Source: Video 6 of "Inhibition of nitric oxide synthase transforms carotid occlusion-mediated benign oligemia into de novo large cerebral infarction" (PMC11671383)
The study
The authors tie off one common carotid artery in mice (UCAO, unilateral carotid artery occlusion), with or without a single intraperitoneal dose of L-NAME (400 mg/kg), which inhibits nitric oxide synthase, and examine blood flow, vessels and brain tissue afterwards.

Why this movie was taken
It belongs to the experiments on vessels and clotting. One BALB/c mouse is filmed by intravital two-photon microscopy through a cranial window, before and at times up to about 24 h after L-NAME + left UCAO; the window is on the side of the occlusion. Texas-red-dextran labels the blood inside vessels; Rhodamine-6G labels platelets and leukocytes. The first frame shows vessels in orange-red; how the two dyes are separated by colour is not stated. Labels give the stage and a clock in seconds, which may restart with each clip. Scale bar 100 µm. The movie ends with post-mortem stills: TTC-stained brain slices (living tissue red, infarcted tissue pale) and whole-brain autofluorescence.

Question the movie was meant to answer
How do labelled platelets and leukocytes behave in cortical vessels before and at different times after L-NAME + UCAO?

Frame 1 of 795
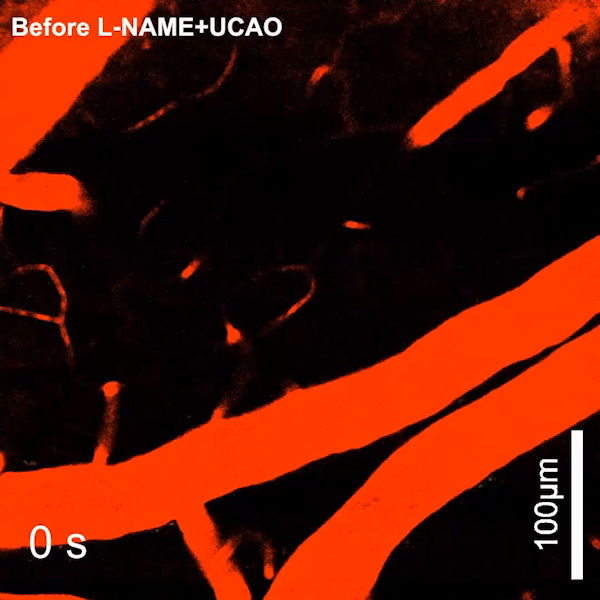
The cortex here is supplied by a living vascular network: large vessels about 50 µm wide at the brain surface send off or receive side branches, which connect with capillaries a few micrometres across. Texas-red-dextran stays in the plasma, so it outlines each open lumen. Red cells exclude it, which probably explains the beaded look of the thin capillary loops. Two large vessels run side by side, but one frame cannot tell artery from vein, since flow direction is not visible.

Normally, endothelial nitric oxide synthase makes nitric oxide, which relaxes vascular smooth muscle, restrains platelet activation and limits leukocyte adhesion. L-NAME will block that synthesis, while tying off the left carotid lowers inflow pressure on this side and leaves the cortex dependent on collaterals through the circle of Willis. The experiment asks whether platelets and leukocytes, labelled with Rhodamine-6G, then stick and obstruct vessels.

At baseline the network looks intact. Dextran fills the large lumens from wall to wall with no filling defects, the tissue between them is dark, so there is no obvious plasma leak, and no clusters of labelled cells line the walls. The plasma signal is near saturation in the large vessels, so single passing cells there could be hidden.

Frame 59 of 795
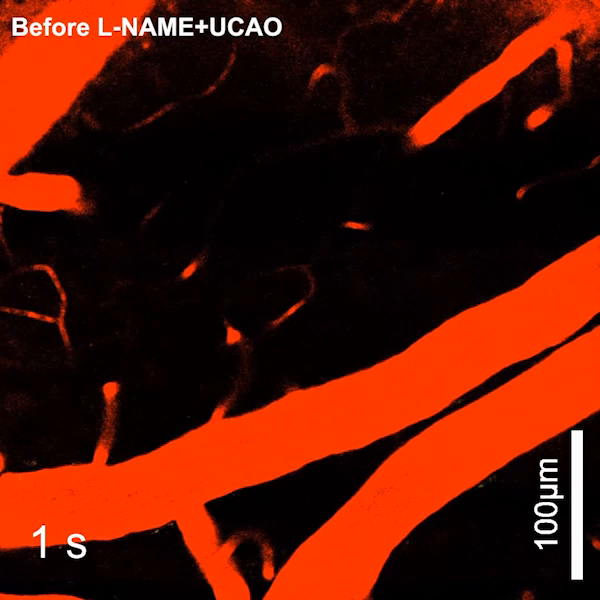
Blood is still flowing through an intact baseline network. In the capillaries, the alternating plasma gaps and dark beads are rearranged from one moment to the next: the branched loop and the long, thin capillary near the large surface vessel show a different pattern, or a smoother one, after about 1 s. This supports the earlier reading that red cells displace the dextran as they pass in single file. Stalled cells would have kept a fixed pattern. The sampling is too sparse to follow one cell, so speed and direction remain unknown.

The large vessels keep the same calibre, as expected over such a short time with nitric oxide synthesis and carotid inflow intact. Faint dark specks in their lumens change without persisting, so they give no evidence of adherent platelets or leukocytes. Several faint capillary segments become more visible, probably because the tissue shifted slightly in depth, so this should not be read as capillary recruitment.

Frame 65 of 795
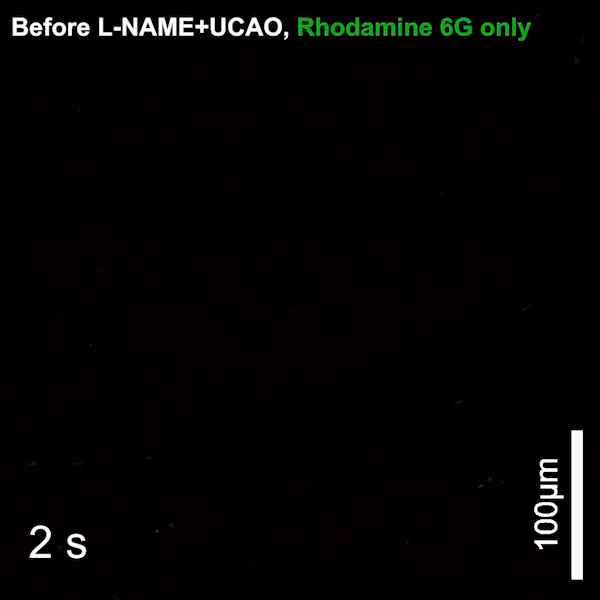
Before treatment, very few platelets or leukocytes appear to be held in these vessels. The plasma signal has been removed to leave Rhodamine-6G alone, so the vanishing network is a display change and not a loss of flow. As the dextran dims, the large lumens show fine lengthwise streaks, probably from moving blood, and no fixed filling defect.

With the plasma masking gone, no large lumen or branch contains an aggregate or a continuous lining of labelled cells. This strengthens the earlier reading of a clean baseline, and fits an endothelium whose nitric oxide still restrains adhesion. A few faint specks, each a few micrometres across, stay put for about 1 s, mostly along the margins of the large vessels or in the gap between them. They could be isolated adherent cells, but several lie just outside the plasma column, so wall or perivascular autofluorescence is equally plausible. Fast-moving or weakly stained cells could still be missed.

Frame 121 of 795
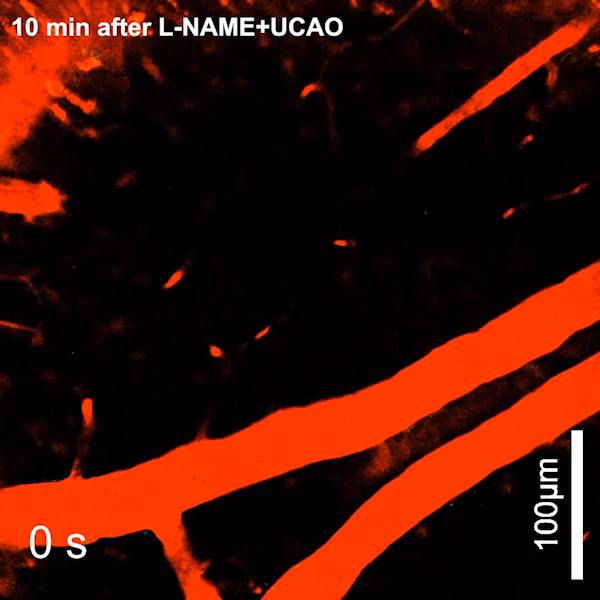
Ten minutes after L-NAME and carotid ligation, the large surface vessels are still open. Texas-red-dextran fills the paired vessels and their side branches with no filling defect, so no large clot has formed in them here, although the saturated plasma signal could hide small adherent cells. The lumens measure roughly 35–40 µm, below the earlier rough estimate of 50 µm. Loss of nitric oxide tone could narrow an artery, and lower inflow pressure could narrow either type, but a changed focal plane would also alter apparent width.

Capillaries show mostly as short, isolated plasma segments. This could mean patchy perfusion, or simply that they cross a thin optical plane; one frame cannot show whether blood is moving. Faint dextran haze between the paired vessels may be an out-of-focus vessel or early leak.

Before treatment, several Rhodamine-6G specks stayed fixed for about another second, which rules out fast transit but not autofluorescence.

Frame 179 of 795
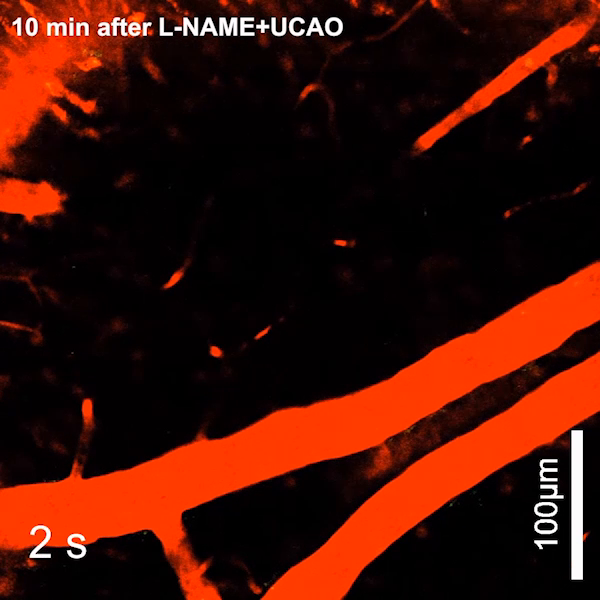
Ten minutes after nitric oxide synthesis was blocked and the carotid tied, blood is still moving in at least some capillaries. Over about 2 s, the thin capillary above the paired vessels changes from separate plasma segments to a beaded chain, and dark gaps rearrange in the small branch joining the upper large vessel. Red cells are therefore probably still passing, although speed and direction cannot be read at this sampling. This weakens patchy perfusion as the explanation for the isolated segments. Several bright ends stay fixed, probably where vessels turn through the optical plane, but stalled segments are not excluded.

The large vessels keep their calibre and develop no persistent filling defect. The haze between them neither spreads nor brightens clearly, which favours an out-of-focus vessel over rapid leak, though 2 s cannot exclude slow leakage. A few tiny specks beside the walls stay put; they could be adherent labelled cells or autofluorescence. Saturated plasma signal still limits detection of platelets and leukocytes inside the lumens.

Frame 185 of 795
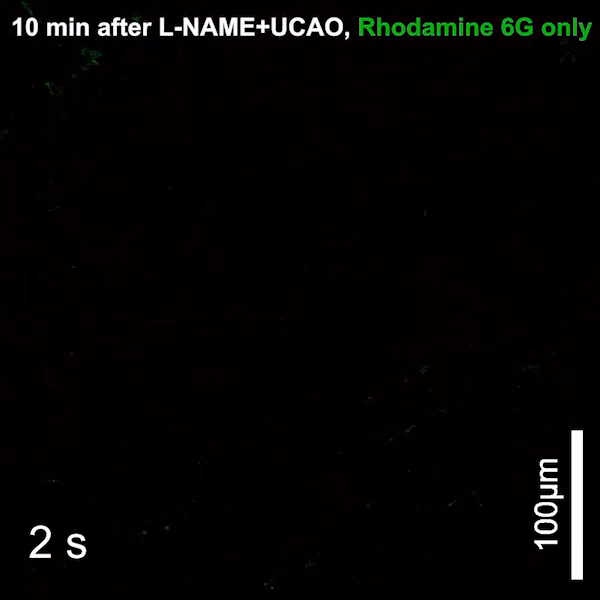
Ten minutes after nitric oxide synthase inhibition and carotid ligation, platelets and leukocytes have still not built up visibly in these cortical vessels. With the plasma signal switched off, Rhodamine-6G shows no aggregate, wall lining or plug in the paired vessels or their branches. This eases the earlier worry that saturated dextran was hiding a large cluster, though fast or weakly stained cells could still be missed. Small dark flecks appear in the large lumens as the dextran dims, but they form no lasting filling defect and probably reflect passing blood cells or noise.

The few persistent specks lie mainly in the gap between the paired vessels and just outside their walls, with a faint patch beside the large vessel at the edge of the field. This distribution resembles baseline and favours perivascular or meningeal autofluorescence, although a few adherent cells remain possible. Losing nitric oxide's restraint has therefore not produced obvious adhesion here yet; any such response would need longer, or occur elsewhere.

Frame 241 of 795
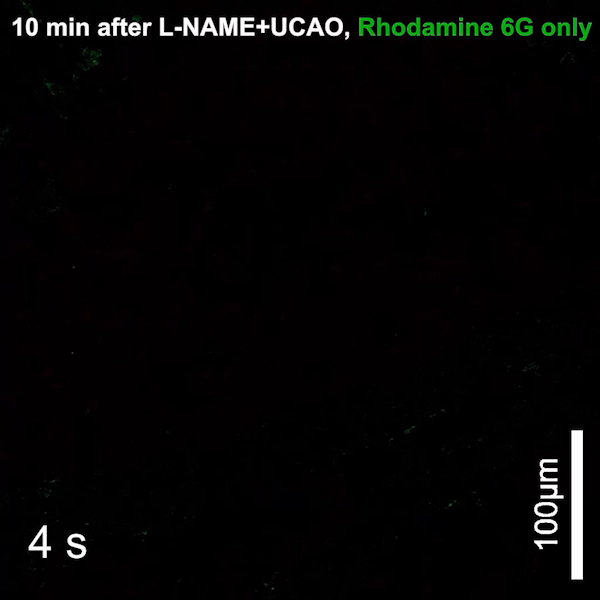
Ten minutes after L-NAME and carotid ligation, blood still carries labelled cells freely through the upper paired vessel. Just after 3 s, one Rhodamine-6G-positive body crosses more than 200 µm of the lumen in about 0.4 s, roughly 0.6 mm/s, heading past the larger side branch. Flow and its direction in this vessel are therefore visible even with the plasma signal off. At that speed the cell is in free transit: rolling leukocytes, held back by brief selectin bonds, travel far more slowly. Motion stretches its image, so platelet and leukocyte cannot be told apart.

Nothing is retained. No cluster grows, lines a wall or plugs a branch over about 2 s, so loss of nitric oxide's restraint on adhesion has not yet produced visible thrombosis in this field. Several specks between the paired vessels, a few isolated points and the patch at the edge of the field hold their positions throughout, which fits autofluorescence or a few firmly attached cells. Other faint specks come and go and probably belong to passing blood.

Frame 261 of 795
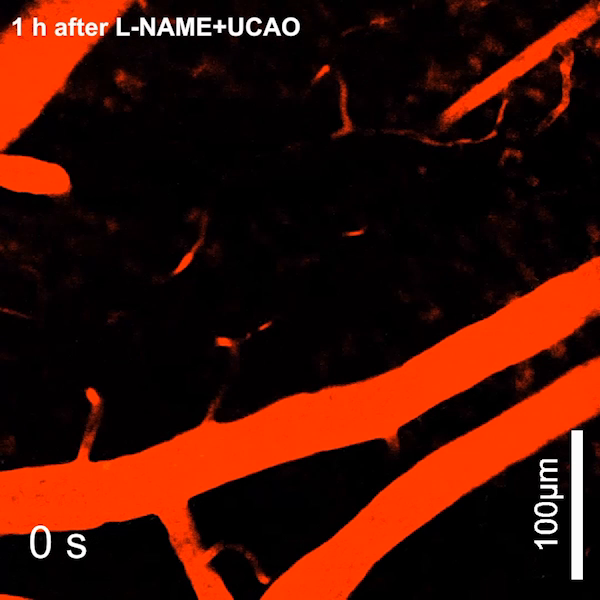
One hour after L-NAME and carotid ligation, the large cortical vessels are still open. Texas-red-dextran fills the paired vessels, still roughly 35–40 µm wide, so neither has closed or narrowed progressively since 10 minutes. Before this clip, the last Rhodamine-6G views at 10 minutes showed only the same fixed specks plus flicker, with no build-up.

Filled lumens show that the vessels are open, but not that blood is moving: stagnant plasma would look the same. The side branch leaving the upper paired vessel is dimmer and mottled, perhaps from packed or passing blood cells, or because it slopes out of the optical plane. Fine dark pits within the upper vessel are too small to indicate a clot. Plasma haze between the pair is limited to small patches, which argues against a substantial leak over the hour. Saturated dextran could still hide adherent platelets and leukocytes.

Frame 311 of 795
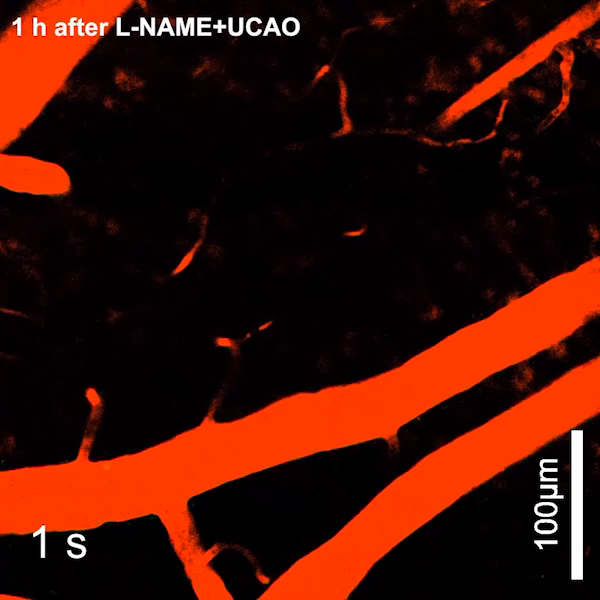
One hour after L-NAME and carotid ligation, blood is still moving in the side branches of the upper paired vessel, while several capillaries look stalled or nearly so. The mottling in those branches is replaced from moment to moment, as expected when red cells pass. In contrast, the plasma segments and dark gaps hardly change over about 1.5 s in the beaded capillary above the paired vessels and in the thin capillary running toward the vessel at the edge of the field. Before treatment, a capillary in this field renewed its whole pattern within a fraction of a second. Capillary flow may therefore have dropped locally, although a capillary weaving through the optical plane also leaves fixed bright segments, and these are not all the same capillaries.

The large vessels keep their calibre, and the dark pits in the upper one disappear, so they were transient cells or noise rather than clot. A tiny spot with a slightly different signal holds its place at that vessel's wall, beside a branch mouth on the side away from its partner. It could be an adherent Rhodamine-6G-labelled platelet or leukocyte, but one static spot does not show build-up, and the plasma signal still masks most of the lumen.

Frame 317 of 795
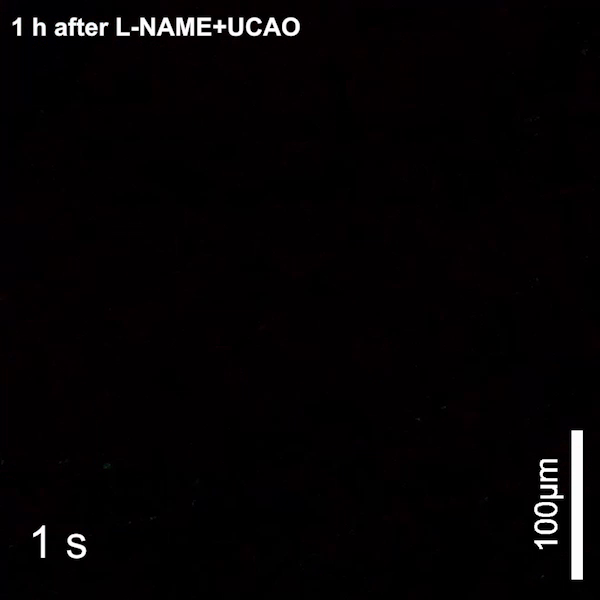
One hour after L-NAME and carotid ligation, platelets and leukocytes have still not formed a visible clot or wall lining here. With the plasma channel faded out, Rhodamine-6G leaves only scattered specks a few micrometres across, and no plug in the paired vessels or their branches.

The spot beside the branch mouth of the upper paired vessel outlasts the dextran and lies just inside the wall, so it is not plasma and could be an adherent cell. A few fainter specks also follow this vessel's margins, but autofluorescence in or beside the wall would look similar.

As the dextran dims, the upper vessel's lumen in particular shows dark mottling about 5 µm in grain. Red cells excluding the dye are a plausible cause, and slower flow could make them easier to resolve than the lengthwise streaks seen at baseline. Noise or the fade itself could do the same, so slowing remains a guess.

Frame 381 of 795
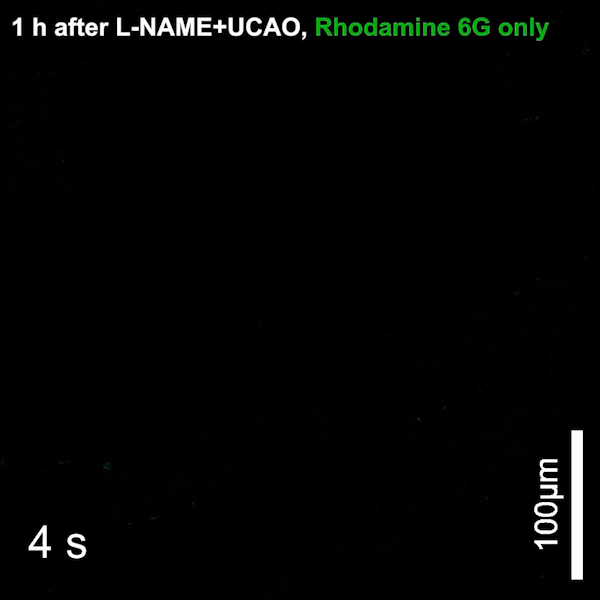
One hour after nitric oxide synthase inhibition and carotid ligation, labelled platelets or leukocytes still pass the upper paired vessel without accumulating. Between about 2.3 and 2.6 s, a particle only 1–2 µm across, the size of a platelet, travels along the lumen at roughly 0.3 mm/s, in the same direction as the cell seen at 10 minutes. Flow in this vessel therefore continues and has not reversed. Two particles at unknown depths cannot show whether it has slowed, because blood moves slower near a wall.

No Rhodamine-6G signal spreads along a wall or plugs a branch over about 3 s. The spot beside the branch mouth stays in place throughout, without growing or shedding pieces. In other venules, rolling leukocytes usually move several micrometres per second or more, so rolling is unlikely here. At 4–5 µm across it is too large for one mouse platelet; it could be a firmly attached leukocyte, a tiny platelet cluster or autofluorescence in the wall. The short row of specks near the same vessel also stays fixed. Any strong adhesive response to lost nitric oxide is still not visible in this field.

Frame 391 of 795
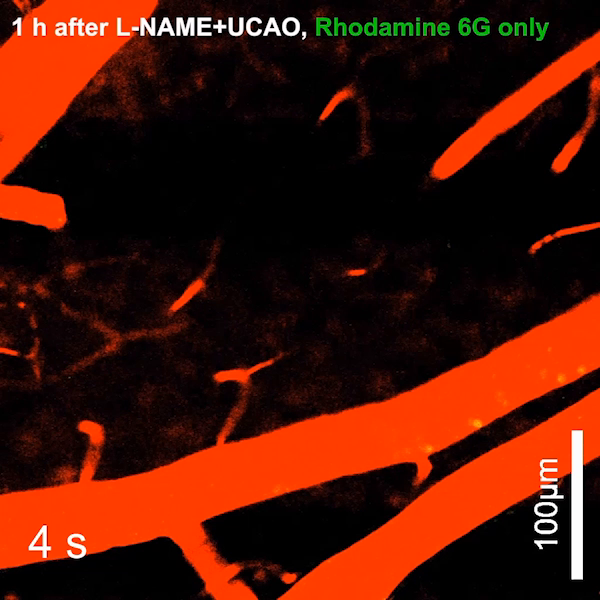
Platelets or leukocytes now appear to be collecting along one large vessel, the first clear departure from baseline. Several Rhodamine-6G-positive spots, about 4–6 µm across, lie inside the upper paired vessel. Most are spaced along the wall facing its partner, and one sits at the mouth of the small branch. The lower vessel shows no comparable row.

The spots did not arrive within this interval: the Rhodamine-6G view at 1 h stayed nearly empty until the picture switched. The caption still reads 1 h, but this is probably the start of a later clip, at a time not yet shown.

Their size fits leukocytes or tiny platelet clusters. Loss of nitric oxide's restraint and slower wall flow could both favour such attachment. In other brain studies leukocytes attach mainly in venules, so this vessel may be a vein. One frame cannot separate adherent from rolling cells.

Both vessels remain open, roughly 40 µm wide, with no plug. The fainter haze between them could be deeper vessels or slight leak.

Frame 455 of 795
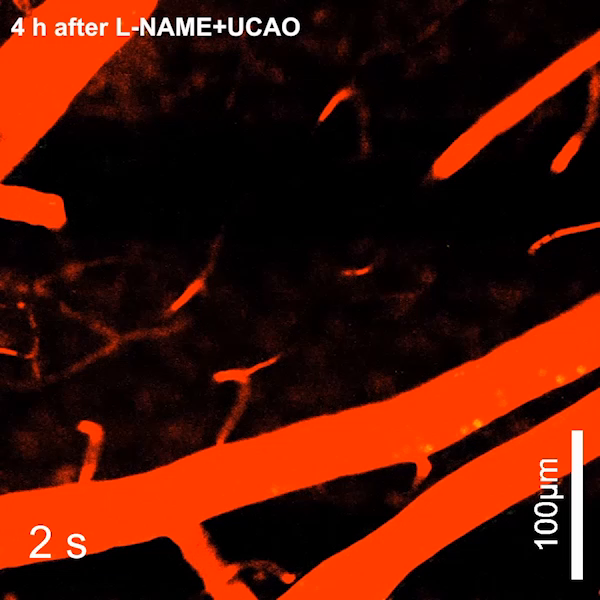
Four hours after L-NAME and carotid ligation, the upper paired vessel holds a few platelets or leukocytes at its wall, and one of them is creeping. At the start of the clip this cell touches a bright fixed spot on the wall facing the partner vessel. Over about 2 s it edges away along the wall, in the direction blood flowed at the earlier times, until their centres lie about 8 µm apart. At 2–3 µm/s this is much slower than blood and fits slow rolling, in which adhesive bonds at the rear of the cell break as new ones form in front. Its size, close to that of its neighbour, favours a leukocyte.

The brightest spots, including those at the branch mouth and the one it leaves, keep their positions, so they are probably firmly attached, though wall autofluorescence is not excluded.

In the capillary nearest the field's edge, two dark gaps shift by only about 2 µm in 2 s, so its red cells are nearly at a standstill. The large vessels neither narrow nor plug. Lost nitric oxide restraint probably contributes to this sparse adhesion, but slower flow could too.

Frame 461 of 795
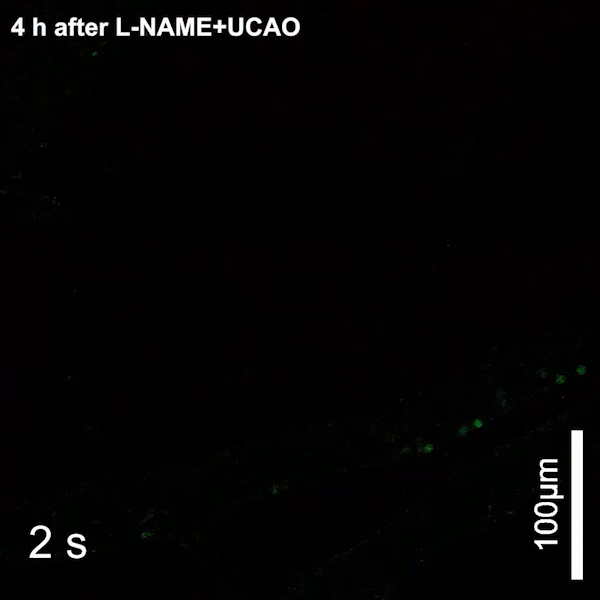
Four hours after L-NAME and carotid ligation, the upper paired vessel holds separate platelets or leukocytes along its wall, without a clot. With the Texas-red-dextran switched off, the brightest Rhodamine-6G spots keep their places at the branch mouth and along the wall facing the partner vessel, so they are not plasma signal. The creeping cell beside one of them is also plasma-independent. Fainter spots continue the scatter farther along the same vessel. The matching view at 1 h showed one clear spot, beside a different branch mouth on the opposite wall and about 200 µm away, so these are newly retained cells.

Each bright spot is about 6 µm across, fitting single leukocytes or small platelet clusters. They have not merged, lined the wall or plugged a branch. A faint spot in the lower vessel does not persist, so adhesion remains largely confined to one vessel, as expected if it is a vein.

As the dextran dims, both paired lumens show dark mottling, probably from red cells, but similar mottling at 1 h means it does not show progressive slowing.

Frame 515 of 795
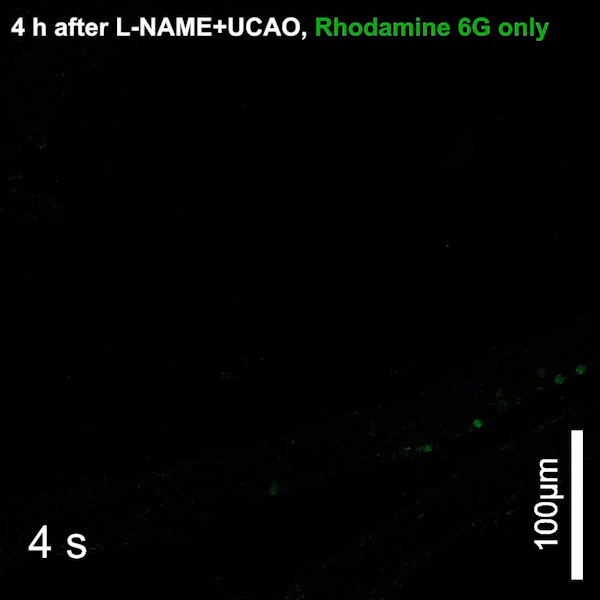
At 4 h, a labelled cell rolls along the wall of the upper paired vessel while its neighbours stay firmly attached. The cell that had been creeping away from a fixed spot now lets go and covers about 17 µm of wall in about half a second, roughly 35 µm/s, in small steps. It reaches the bright cell at the small branch's mouth and within a few tenths of a second can no longer be told apart from it. It may have stopped there, slipped past or entered the branch. This is rolling: far slower than the 0.3–0.4 mm/s at which tiny specks pass along the opposite wall, and in the same direction. In human skin grafted onto mice, L-NAME increased leukocyte rolling through P- and E-selectin, and also adhesion (PMC3414823); the same could happen here but is not tested.

Another labelled body slides along the wall just beyond the larger side branch at about 0.1–0.2 mm/s. That branch meets the vessel at an angle suited to joining the flow, which fits a tributary entering a vein.

The four brightest spots keep their places. None grows, merges or spreads, so these look like separate adherent cells rather than a growing clot. Lost nitric oxide and slower flow both remain possible causes.

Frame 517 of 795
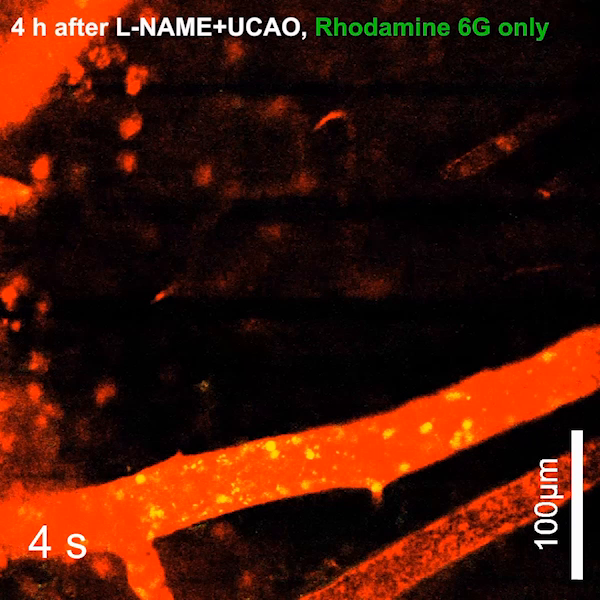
Platelets and leukocytes now occupy the upper paired vessel in far greater number than at 4 h. The picture switched abruptly, so this is probably the start of a later clip under the old caption; the build-up itself was not seen.

Dozens of Rhodamine-6G-positive spots are scattered across this vessel. The larger ones, about 5–8 µm, fit leukocytes or small platelet clusters, and several form a clump about 15 µm across near the wall facing the partner. Crowded 1–3 µm specks between the two branch mouths fit platelets or tiny aggregates. Another spot sits at the small branch's mouth, where a cell was also held at 4 h and where disturbed flow might favour capture. Platelets may be joining attached leukocytes, but staining cannot identify either, and one view cannot prove attachment.

The lumen remains about 44 µm wide, as at 4 h, and unplugged. The lower vessel, now about 34 µm wide, still lacks such spots, but dark, red-cell-sized gaps fill its plasma, possibly reflecting slow flow or stasis. Changed focus or dye brightness could exaggerate these differences.

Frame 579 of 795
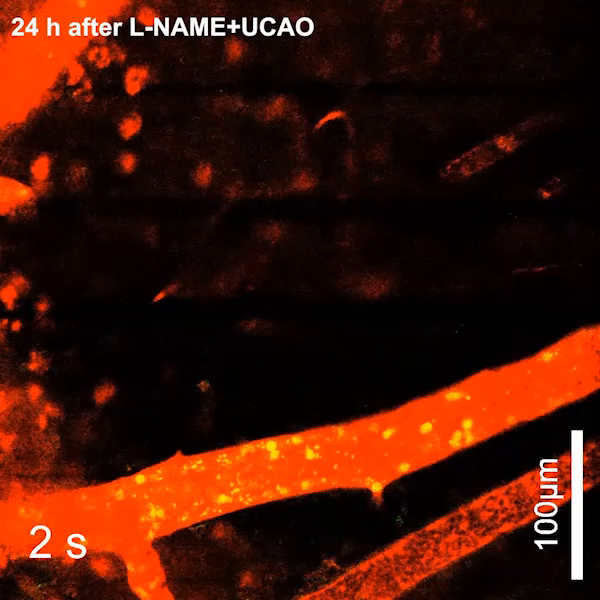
Twenty-four hours after L-NAME and carotid ligation, blood has stopped, or almost stopped, in the lower paired vessel, while the upper one is studded with adherent platelets or leukocytes. The dark, red-cell-sized gaps in the lower vessel keep nearly the same pattern for about 2 s. Moving red cells would replace it many times, as they did in a baseline capillary, so this looks like a column of stationary, packed red cells. The dim vessel that slopes down into the tissue keeps its grain too, and the bright capillary arc and nearby tip scarcely change. Low inflow, arterial narrowing or a blockage out of view could each cause such stasis.

The new caption confirms that the previous view already belonged to this clip. In the upper vessel, the larger Rhodamine-6G spots, the clump and most fine specks keep their places, but its saturated plasma hides whether blood still flows past them. If it too is slow, weak bonds would be enough to hold cells there.

Rounded, dextran-positive bodies about 10–18 µm across, some ring-like, lie outside the large vessel at the edge of the field, with haze nearby. These fit cells that took up leaked plasma, such as macrophages or injured cells, but small vessels in cross-section could explain some. They stay fixed, and no leak is seen happening.

